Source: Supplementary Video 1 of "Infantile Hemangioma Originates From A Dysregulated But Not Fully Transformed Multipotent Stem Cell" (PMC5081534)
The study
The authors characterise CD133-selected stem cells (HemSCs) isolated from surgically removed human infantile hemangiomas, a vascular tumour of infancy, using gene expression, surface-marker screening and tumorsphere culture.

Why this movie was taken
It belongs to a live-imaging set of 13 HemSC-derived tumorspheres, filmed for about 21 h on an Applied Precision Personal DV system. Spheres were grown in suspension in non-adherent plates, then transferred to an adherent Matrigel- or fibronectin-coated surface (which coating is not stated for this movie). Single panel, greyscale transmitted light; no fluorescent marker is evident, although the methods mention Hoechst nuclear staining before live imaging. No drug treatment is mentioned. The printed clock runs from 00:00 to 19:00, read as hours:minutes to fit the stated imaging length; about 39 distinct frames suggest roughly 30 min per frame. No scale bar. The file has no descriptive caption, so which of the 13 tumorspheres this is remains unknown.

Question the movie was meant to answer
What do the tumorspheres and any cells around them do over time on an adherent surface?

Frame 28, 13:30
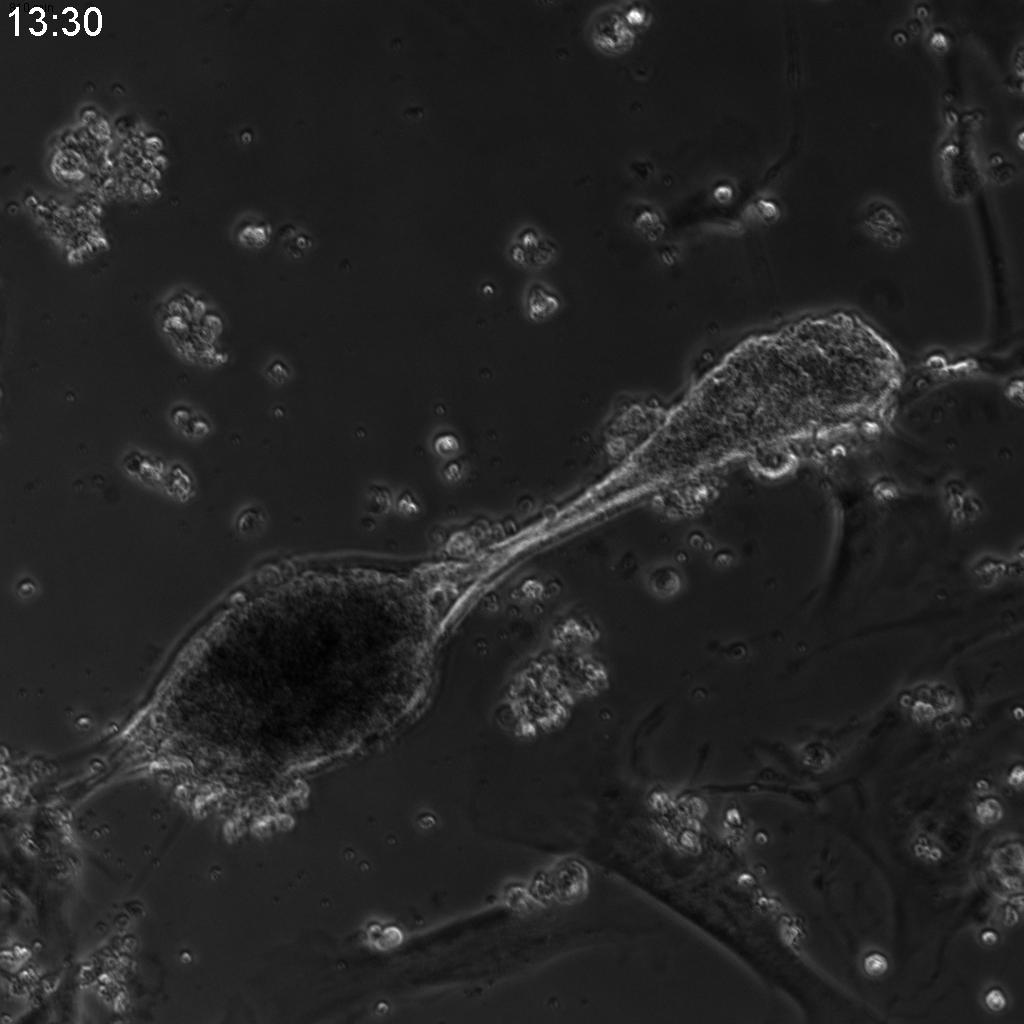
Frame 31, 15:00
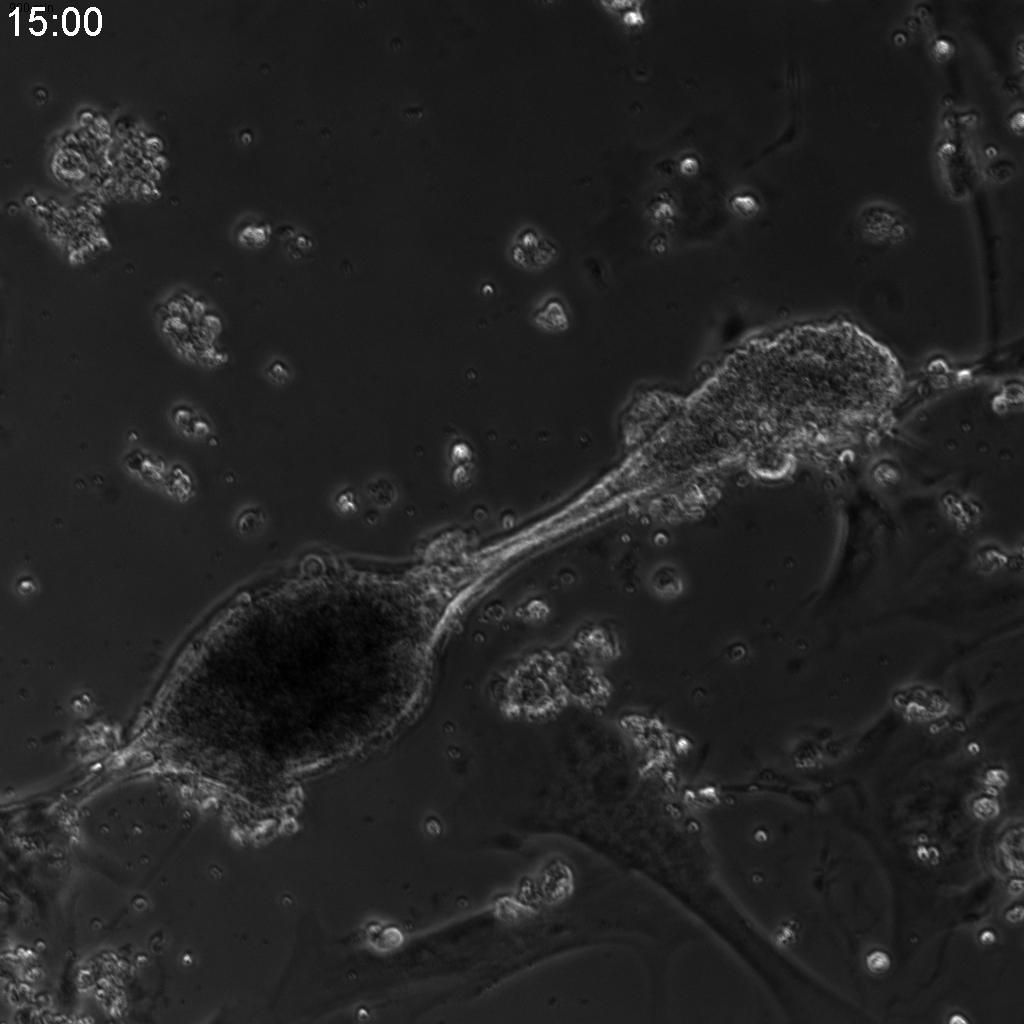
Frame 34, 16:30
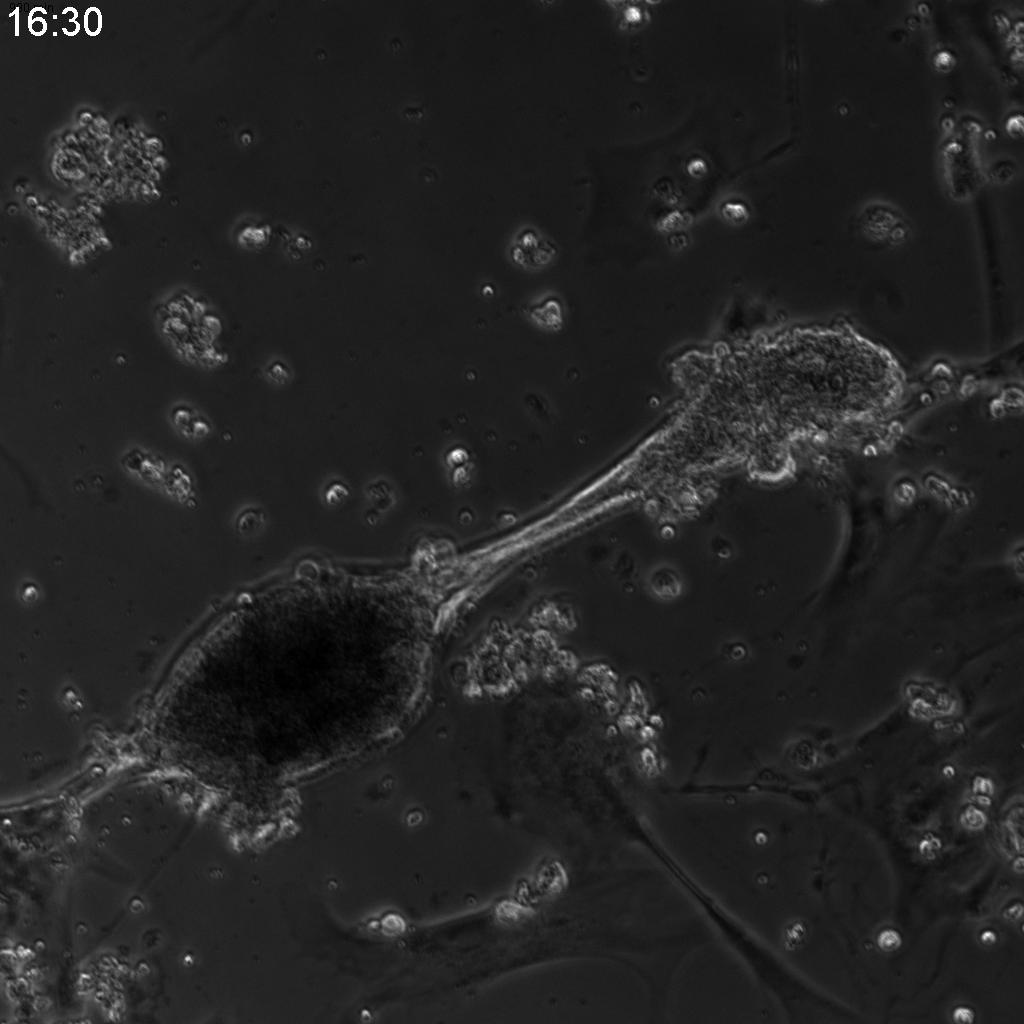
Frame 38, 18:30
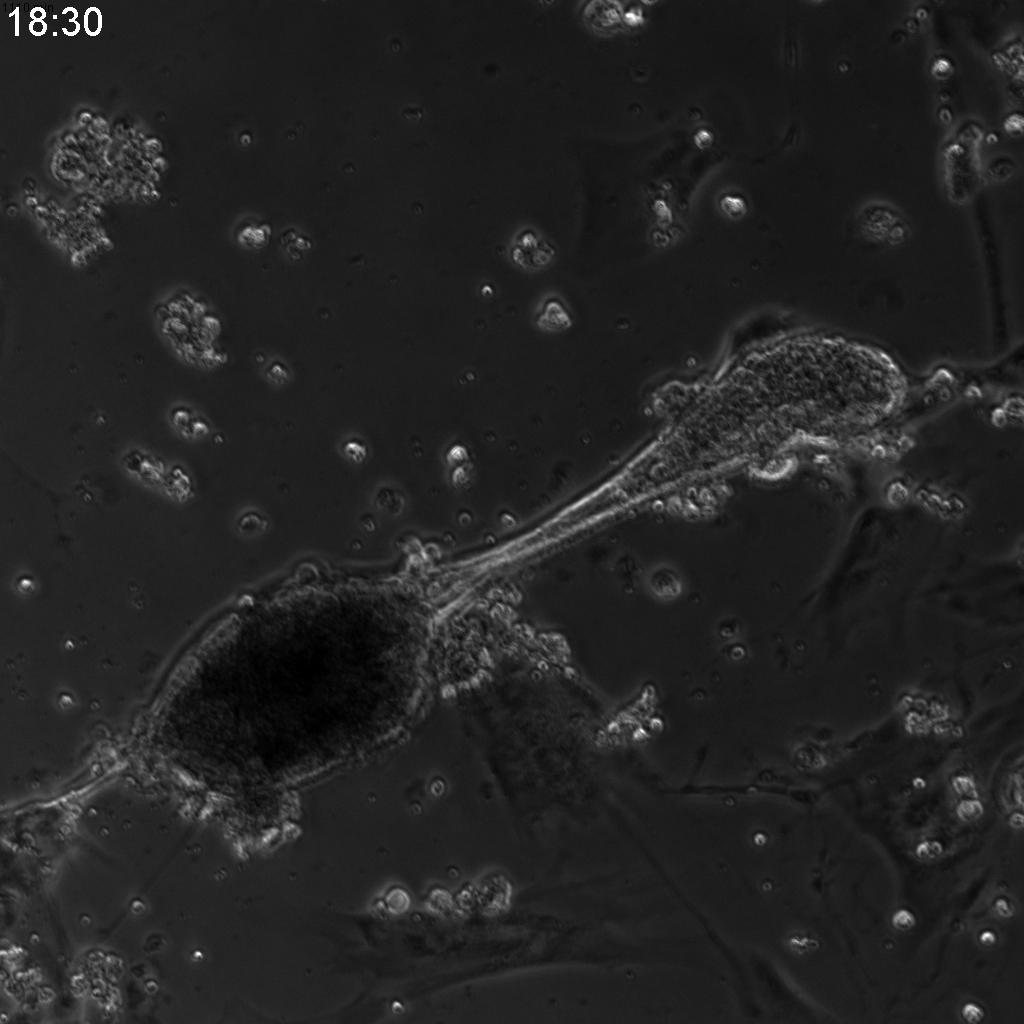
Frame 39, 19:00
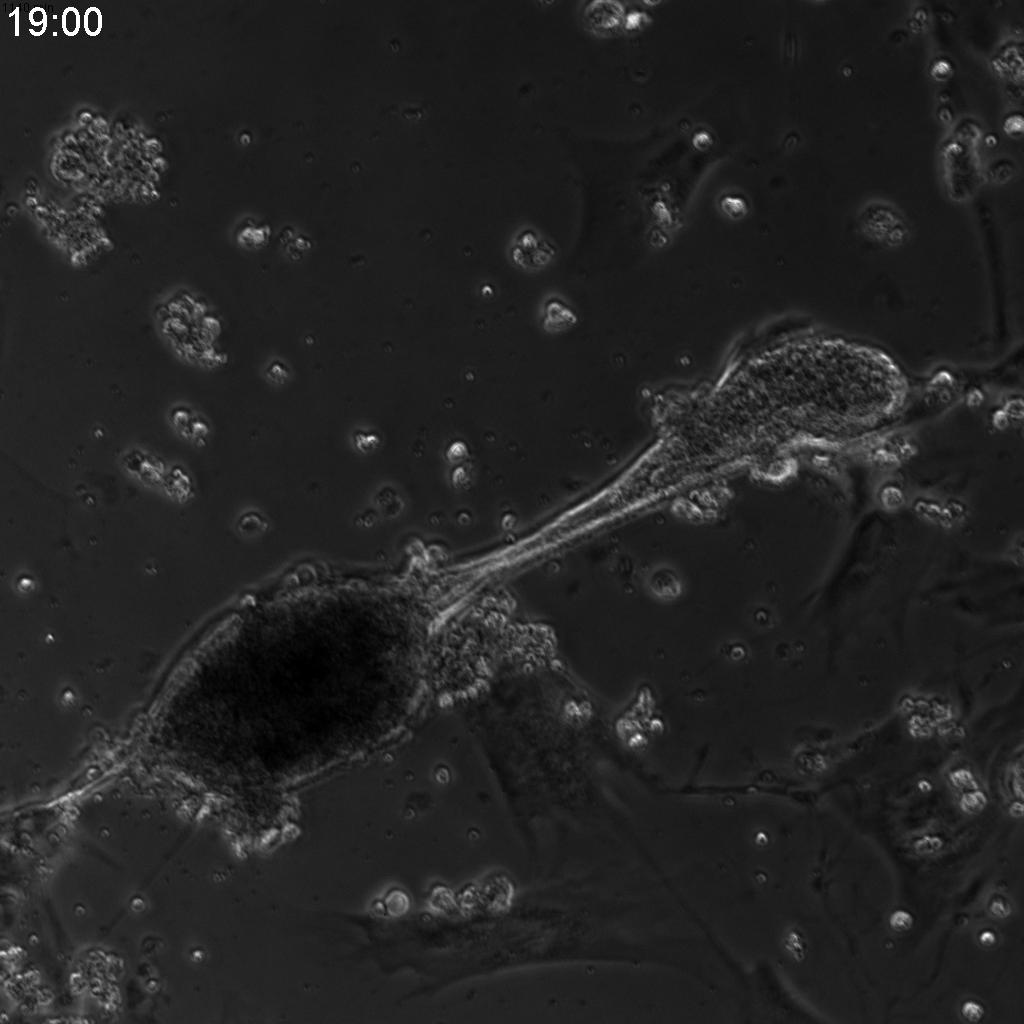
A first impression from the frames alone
A large substrate cell crawls to the larger tumorsphere, delivers loose cell clumps and stalls there. Seen: the broad front and dark oval, probably the nucleus, advance together with a long trailing tail. Clumps on the leading edge move with it, the first reaches the sphere flank by about 17:30, and the cell body then stalls while its tail thins. Inference: adherent cells may feed loose cells to tumorspheres, so a sphere could grow by accretion as well as division. Attraction to the sphere, following a stiffness or matrix gradient, and a chance encounter that ends in blockage all remain possible. One cell cannot separate these.

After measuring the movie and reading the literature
Crawling cells bring loose clumps to stem-cell spheres
In cultures from an infant blood-vessel tumour, 2 crawling cells in 2 of 3 films ended up against a ball of cells with loose round bodies beside it, but 14 other moving clumps showed no preference for the balls, so carrying looks incidental rather than a feeding service.

First, what failed. If spread cells served spheres by carrying material to them, moving clumps should head for spheres. Among 14 other displaced clumps in Videos 1 and 2, 7 moved toward the nearest sphere and 7 away (p = 0.47 against random headings); adding the two deliveries found by eye gives 9 of 16 (p = 0.24). The tracks are fragmentary and missed both deliveries, so attraction is unsupported rather than disproved. Viability and incorporation of the bodies cannot be tested here.

The event itself is real. A broad cell below the larger sphere crawls 231 px over frames 28-37, slowing from 25-43 to 10-13 px per frame after frame 35, while its tail becomes a thread. The gap between the nearest clump and the sphere shrinks from 78 to 26 px by frame 33 and closes around frames 34-36. The sphere edge stays still and control clumps hardly move, which excludes drift and flow.

Its history changes the reading. The delivered clump had rested near the sphere for hours, shifted about 35 px away from it at frames 18-21, and only then approached. A second clump was swept about 130 px backward across the cell before riding forward, and part of it was left behind. Rearward motion of objects on the surface of crawling fibroblasts is established; here that cause is inferred. The first clump also lagged the cell, moving 83 px to the nucleus's 231, so pushing is as possible as riding.

A similar event occurs in 1 of 2 other films. In Video 2 a spindle cell bearing two clumps reaches an aggregate and a large round body then stays on the surface to the end, about 9.5 h. The body's identity is inferred across one frame where tracking failed, and the aggregate also changed shape toward the cell. Video 3 gives no clear delivery.

I therefore keep a narrow claim: in 2 cells, in 2 of 3 films, a crawling cell and loose bodies ended in contact with a sphere. Incidental displacement explains this. Many bodies are smaller than the carrier's nucleus and may be dead. The stall, watched for only about two hours, may be blockage or a pause.

The source paper reports only 'active movement and engagement'. Its still images, including Supplementary Fig. 3, show loose clumps around spheres without comment. The nearest known work is 'cellular snowballing', where crawling cells gather microgels into spheroids. What remains new is the setting and the backward-then-forward path of the cargo.

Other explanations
Rivals can overlap with the best explanation.
1. The cell was attracted to the sphere (soluble signal, matrix or stiffness gradient): about 15%. For: the nucleus headed 4 degrees off the facing flank and 29 degrees off the sphere centre, n = 1, and this cell was selected because it arrived. Against: no bias in the 14 other clumps; that test follows clumps, not cells, so cell headings remain untested.
2. The sphere reeled in the clump without the cell: about 10%. For: clump A is the last object before the flank, and in Video 2 the aggregate did change shape toward the incoming cell. Against: A sat still beside the sphere for about 6 h, first moved away, and advanced as the cell arrived.
3. Fluid flow: under 3%. Neighbouring clumps stayed put.
4. Drift, focus or splice artefact: under 2%.
5. The slowing is a pause caused by the stretched tail rather than blockage by the sphere: about 35%. Only about 2 h follow contact, so neither can be excluded.

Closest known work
PMC13248798 (opened at passages), 'Cellular Snowballing', is nearest: adherent fibroblasts attach to microgels, propel them by crawling on the substrate and gather them into growing 3D aggregates. Same: crawling cells bring bodies together into a spheroid. Differs: engineered gels, untreated plastic, no pre-formed tumorsphere. What is left as new: the setting (patient-derived hemangioma spheres with their spread cells) and the backward-then-forward path of the clumps, in 2 films.
PMC5299216 (opened at passages): beads on the fibroblast lamellipodium move rearward at the speed of actin. Same: rearward ride. Differs: small beads, no delivery.
PMC5691206 (opened at passages): cells spreading from aggregates take up small particles and push away those above about 5 micrometres. Same: large bodies displaced by spreading cells. Differs: outward clearing.
PMC9617469 (abstract only): mesenchymal condensation. PMC10690954 (abstract only): time-lapse of sphere formation and adhesion.
PMC5081534 (source, opened): unspecific 'engagement' only.

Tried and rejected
Preferential transport toward spheres: tested, not supported (7 of 14). That test has limits: automated tracks are fragments of at least 10 frames with at least 40 px net motion; sphere centres and exclusions of sphere parts were set by hand; two tracks come from neighbouring clumps of one chain; one is an early fragment of clump A; and the automated listing missed both hand-found deliveries, so it is insensitive to the very event and does not disprove attraction. Video 3 was left out because it lacks a clear sphere.
Texture segmentation merged A with the sphere after contact, so gap profiles and template tracking were used. Template tracking of B was poor while it deformed (0.47-0.6). Video 2 cargo tracking failed at frames 19-21. The lamella edge could be seen but not measured reliably. The tail-contrast measure is noisy before frame 34.

